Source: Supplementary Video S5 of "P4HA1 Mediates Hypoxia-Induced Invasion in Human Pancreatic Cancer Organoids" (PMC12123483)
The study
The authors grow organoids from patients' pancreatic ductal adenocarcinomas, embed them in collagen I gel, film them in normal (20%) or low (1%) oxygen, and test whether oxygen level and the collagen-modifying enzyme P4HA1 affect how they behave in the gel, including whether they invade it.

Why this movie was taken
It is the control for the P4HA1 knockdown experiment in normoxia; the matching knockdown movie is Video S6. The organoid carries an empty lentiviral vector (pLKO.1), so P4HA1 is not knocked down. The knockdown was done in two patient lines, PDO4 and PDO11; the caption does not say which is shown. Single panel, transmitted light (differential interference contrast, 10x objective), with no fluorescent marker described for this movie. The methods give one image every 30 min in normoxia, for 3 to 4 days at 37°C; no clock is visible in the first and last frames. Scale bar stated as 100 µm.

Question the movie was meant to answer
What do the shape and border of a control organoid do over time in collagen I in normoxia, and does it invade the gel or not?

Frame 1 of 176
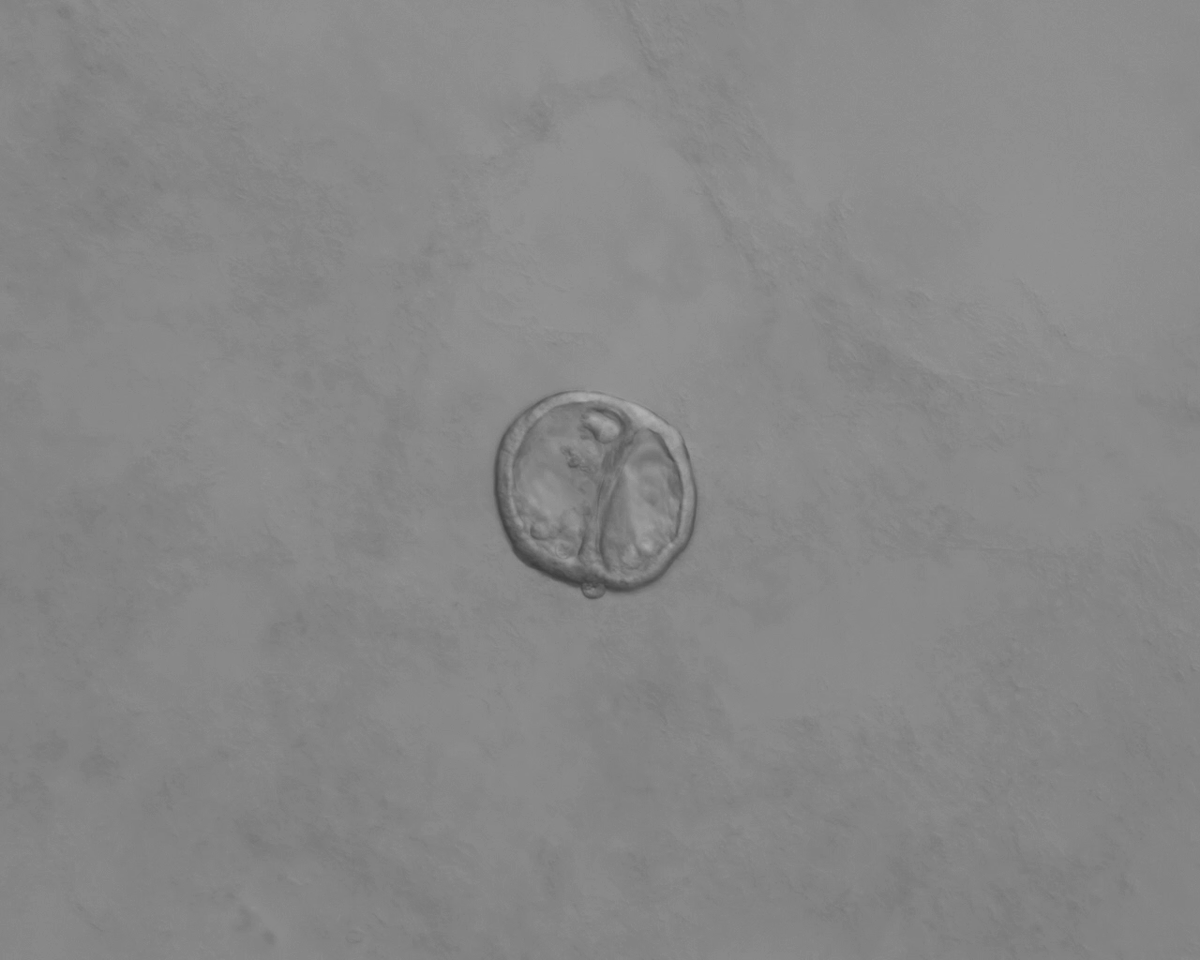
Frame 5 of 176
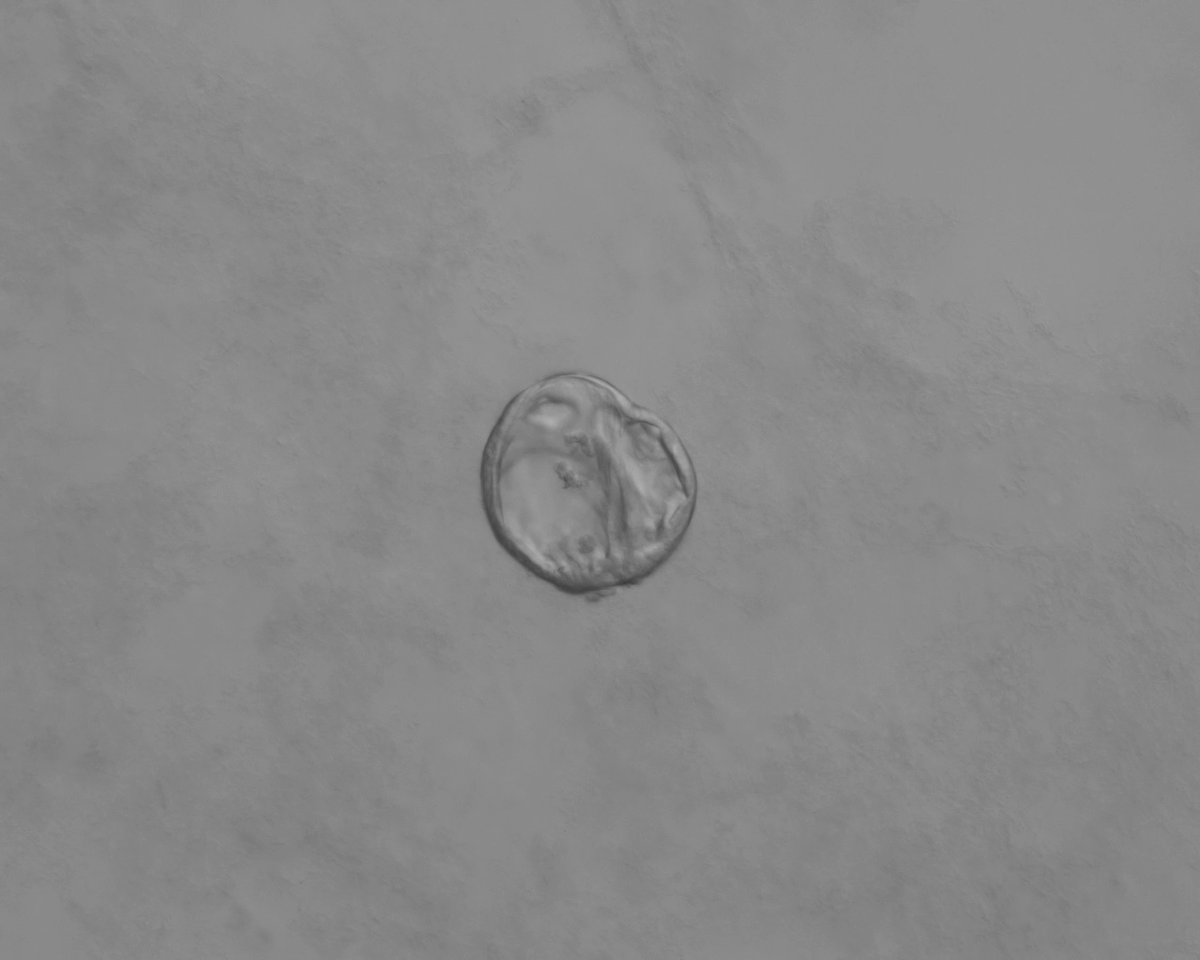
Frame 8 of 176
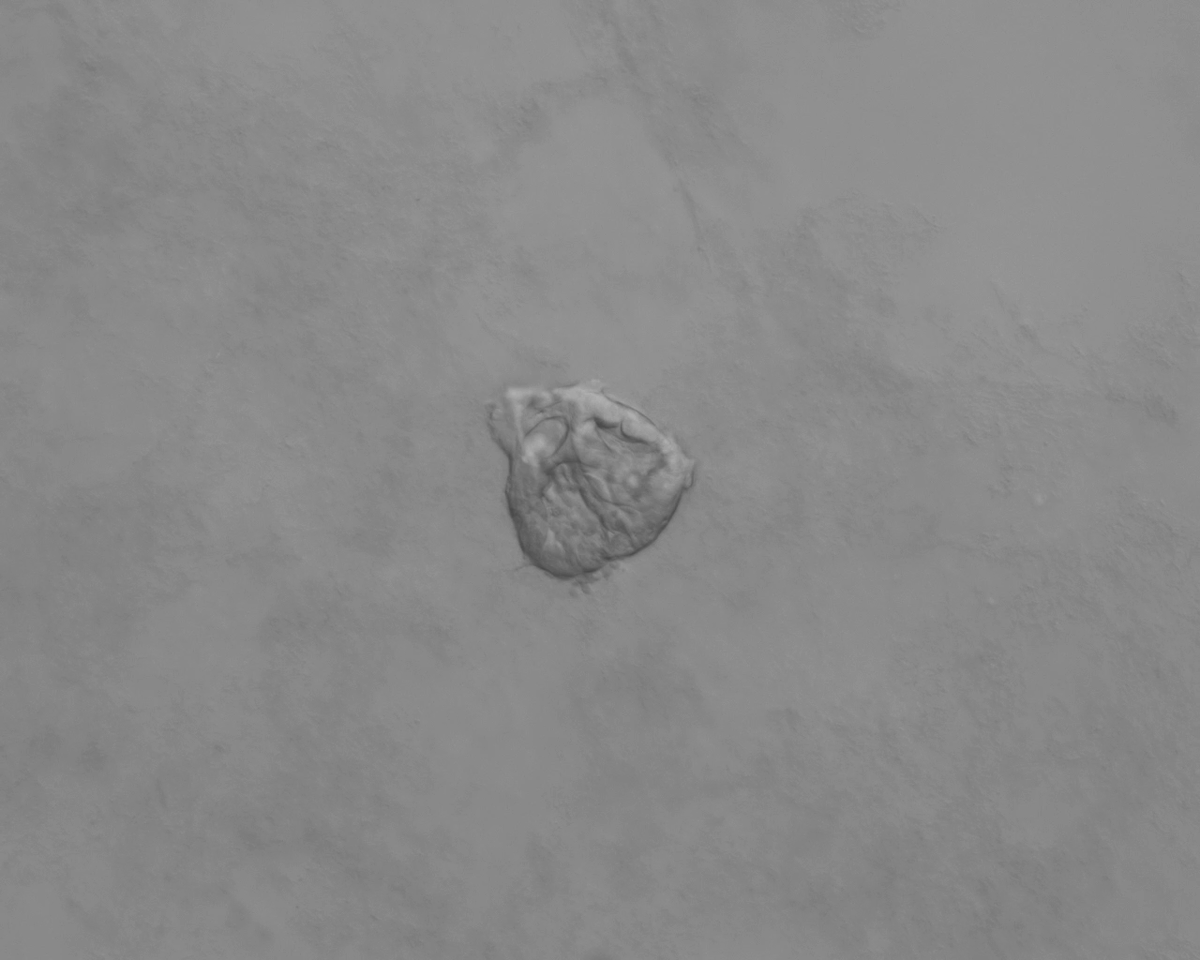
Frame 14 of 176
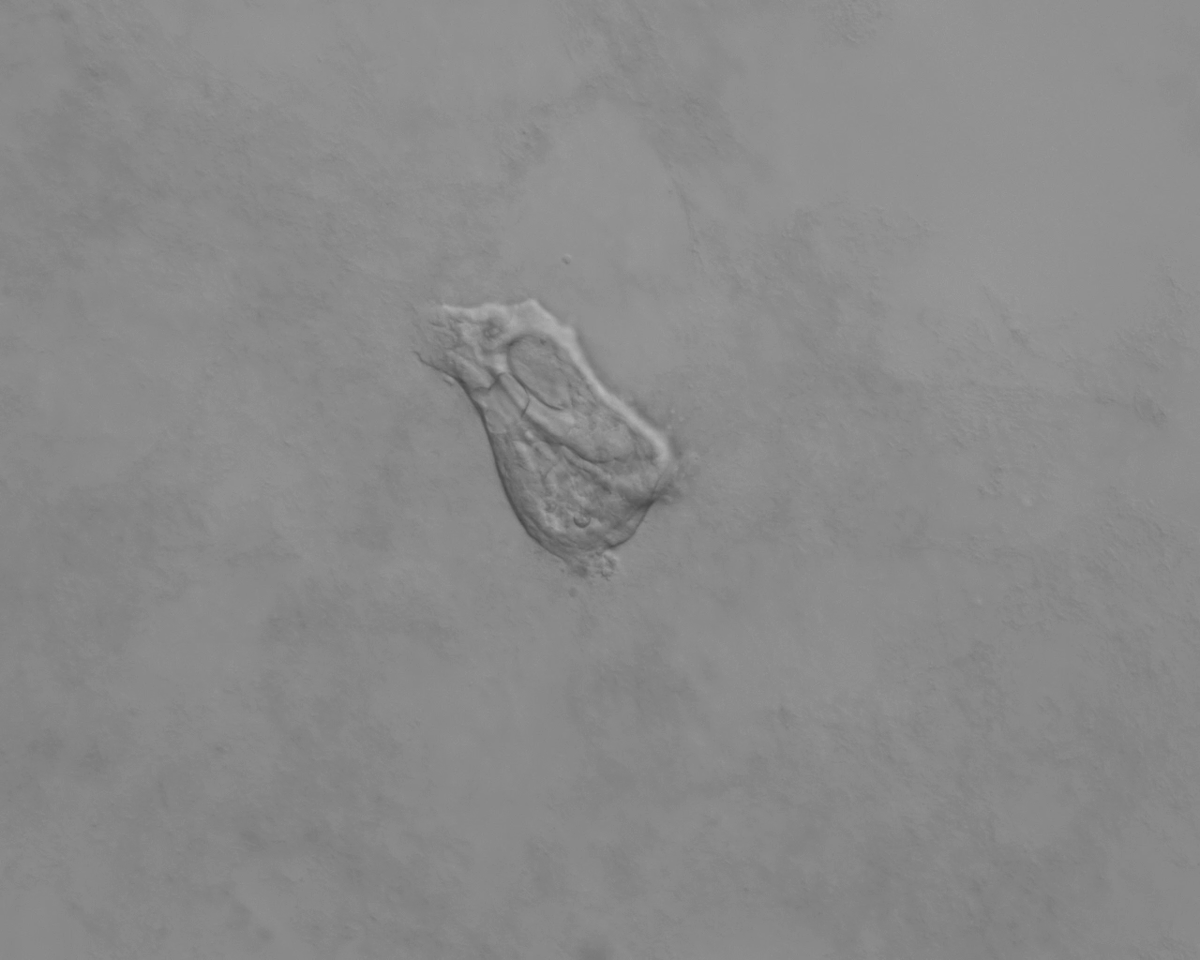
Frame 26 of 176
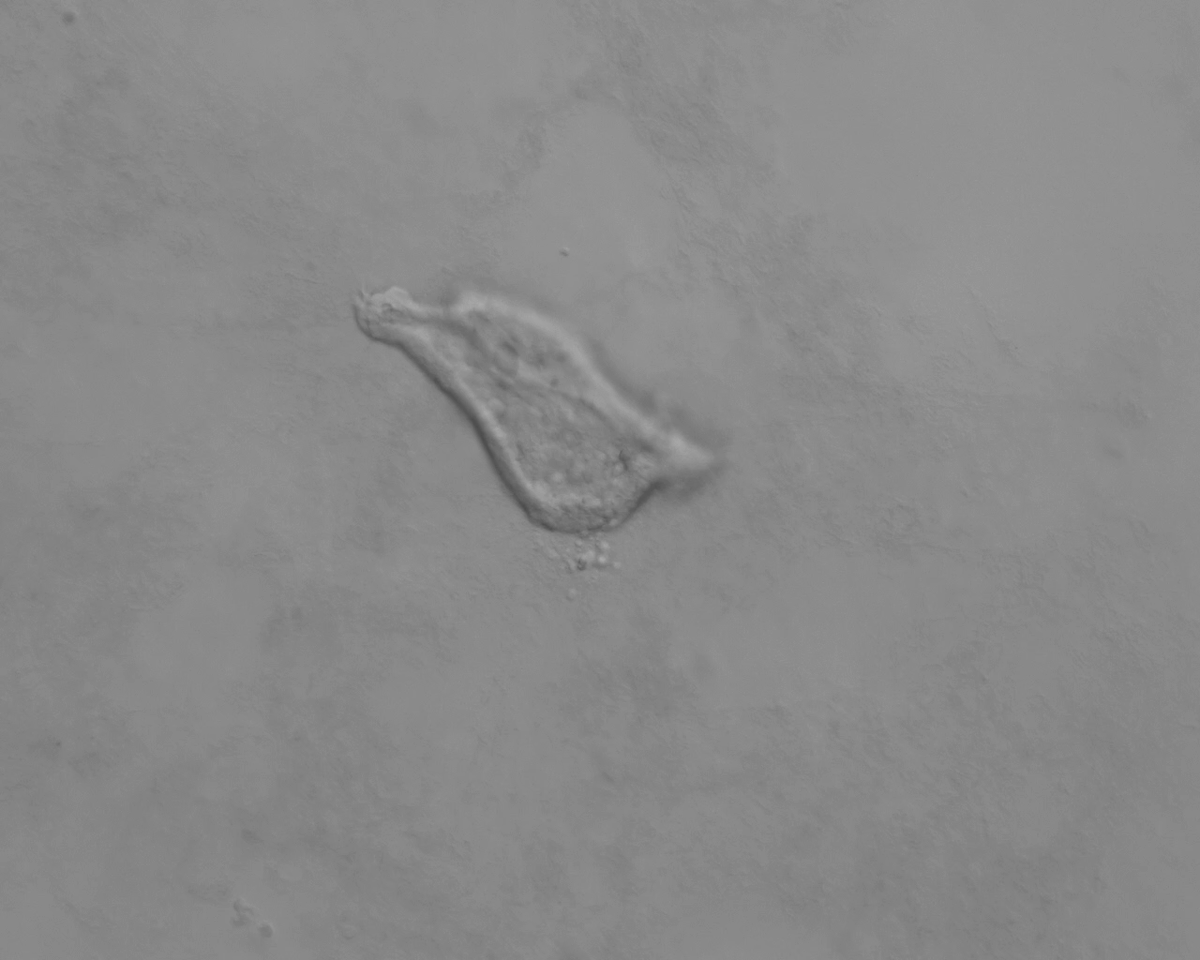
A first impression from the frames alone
Abrupt cyst deflation comes just before the first invasion, which starts at a corner that did not fully retract. Seen: a smooth inflated cyst (frame 6) becomes a folded, angular body by frame 8. The upper-left corner left by that collapse is the broad frayed front at frames 11-14 and the spike at frame 21, and the opposite corner becomes the second protrusion. Known: epithelial cysts can lose luminal fluid suddenly, and wall tension affects actomyosin and adhesion. Inference: points where the wall stayed gripped to collagen may have become leader sites, so lost pressure could help turn a rounded cyst into an invasive one. This is one event in one organoid. The notes report that the knockdown organoid in Video S6 deflates without forming a strand, so collapse alone may not be enough.

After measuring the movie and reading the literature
Cyst shrinks suddenly as its first protrusion appears
In one film a hollow pancreatic cancer organoid abruptly loses about a fifth of its outline area and its first invasive front appears in the same half hour, but across six films neither event reliably comes first and one organoid deflates without promptly protruding.

What cannot be settled comes first: whether deflation triggers invasion needs faster imaging, many organoids and a puncture or swelling-block experiment. None is in these files, and the one available test, event order across movies, is mixed.

The film starts with a smooth, partitioned, fluid-filled cyst that swells for six frames. Between frames 6 and 7 it abruptly shrinks: outline area falls 15%, and 22% by frame 8, with inner compartments folding. Brightness and background are continuous. The collapse is real.

The sequence needs correction. The upper-left front is already there in the first shrunken frame. The border in that sector never moves inward (116, 119, 130, 138, 156 px from frame 6), while the left wall retracts from 111 to 85 px in two frames. The right corner does retract about 10 px before a spike at frame 10. At one image per 30 min, collapse and protrusion are simultaneous.

Was this a corner that stayed gripped? Tracking collagen texture shows gel dragged inward all round, 5-8 px in every sector at 6->7, with nothing special at the upper left; at 7->8 that sector moved least, which is ambiguous. Gel also moved inward during frames 1-6 while the cyst was growing, so pulling may precede collapse (inference; gel compaction or focus change remain possible). The method reads both directions in S6.

Other films: in S1 a corner forms several frames before a 15% shrinkage; in S2 a spicule precedes a 17% drop by one frame; in S3 a 12.5% drop and a corner come together, but the strand grows during refilling. So 4 of 6 organoids pair the events within about 4 frames, but only 2 of 7 abrupt shrinkages (S5, S3) are compatible with shrinkage first. The knockdown S6 deflates three times without a prompt new protrusion; its clear spike comes about 22 h after the first, while swelling, and at the last deflation one protrusion pulls back. S7 shrinks slowly. Deflation is not sufficient, and prior collapse is not clearly necessary.

Best reading: one episode of remodelling, pulling and volume loss, causal order unknown; coincidence is a serious rival. The source paper scores endpoint invasion and circularity, including Supplementary Fig. S4 for this experiment; I found no timing of deflation. Lumen collapse changing pancreatic organoid shape is known (PMC12807866), as is matrix-deforming PDAC growth (PMC9445099). What is left is the co-timing with a first invasive front: a lead, not a result.

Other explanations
1. Coincidence of two common events soon after transfer to collagen (about 25%). For: abrupt shrinkage is common (7 events in 5 of 6 organoids: S5, S1, S2, S3 one each, S6 three; S3 also dips 6% at 9->10 with no corner by frame 12) and protrusions are common. Against: same interval in S5.
2. First reader's idea, deflation triggers invasion at corners that stayed gripped (about 15%). For: site match in S5; S3 shrinks 12.5% (49,629->43,421 px, frames 13->14) with a corner seen at frame 15 and a nearby spike at frame 28; low upper-left gel motion at 7->8. Compatible order in 2 of 7 events only. Against: at 6->7 the gel is pulled in on all sides; the S5 right corner retracted; the S3 spike grows while refilling; S1 and S2 protrude first; S6 loses 31% (112,858->77,672 px, frames 10-13) with no prompt protrusion, shows a small corner by about frame 36-44 while refilling, and a clear spike at about frame 56 while inflating. At the second S6 deflation (-21%, 70->74) the spikes already exist; at the last (168-172) the upper-left protrusion pulls back and the lower strand looks detached. S6 is a knockdown, so not a pure control.
3. Reverse: a wall cell breaking ranks opens the seal and fluid leaks (about 15%). For: S1 and S2 order, co-location in S5. Against: S3 and S6 carry protrusions while swelling; no dye.
4. Splice, drift or focus artefact: rejected for the collapse.

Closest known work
Nearest opened: PMC12807866 (passages). In pancreatic organoids, opening tight junctions collapses the lumen, and sustained permeabilisation turns about half of spherical organoids into branching ones. Same: volume/pressure loss linked to a non-spherical shape. Differs: developing mouse pancreas, Matrigel, no invasion of collagen. Left as new: only the co-timing of an abrupt deflation and a first invasive front in a human PDAC cyst in collagen.
PMC9445099 (passages opened): murine PDAC organoids in collagen; protrusions extend and retract and matrix is deformed. Differs: branches first, lumen last, no cyst collapse.
PMC8419000 (not opened; reference): inflation-collapse dynamics shape intestinal organoids. Differs by title: intestinal, not invasion.
PMC10104894 and PMC10605924 (not opened; openings): invasive PDAC organoid transcriptomes; protrusions through basement membrane.
No title or opening returned by my searches ties cyst deflation to a first invasive front; this is a limited search.

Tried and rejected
Whole-frame drift from background patches: patches disagreed by up to 44 px as the movie went on, so local matching with an angle-balanced translation was used. First gradient mask too loose; replaced by local-texture outlines. Outlines discarded where they visibly fail: S6 refractile frames and after 170, S2 after about frame 19, a few S3 frames. Rejected: splice, exposure, drift. Not supported: corner-specific gel anchorage at 6->7. Corrected: the notes' statement that S6 forms no strand; it does protrude. Dropped from the claim: any effect of P4HA1, since S6 is a single knockdown organoid. No micrometre conversion made.

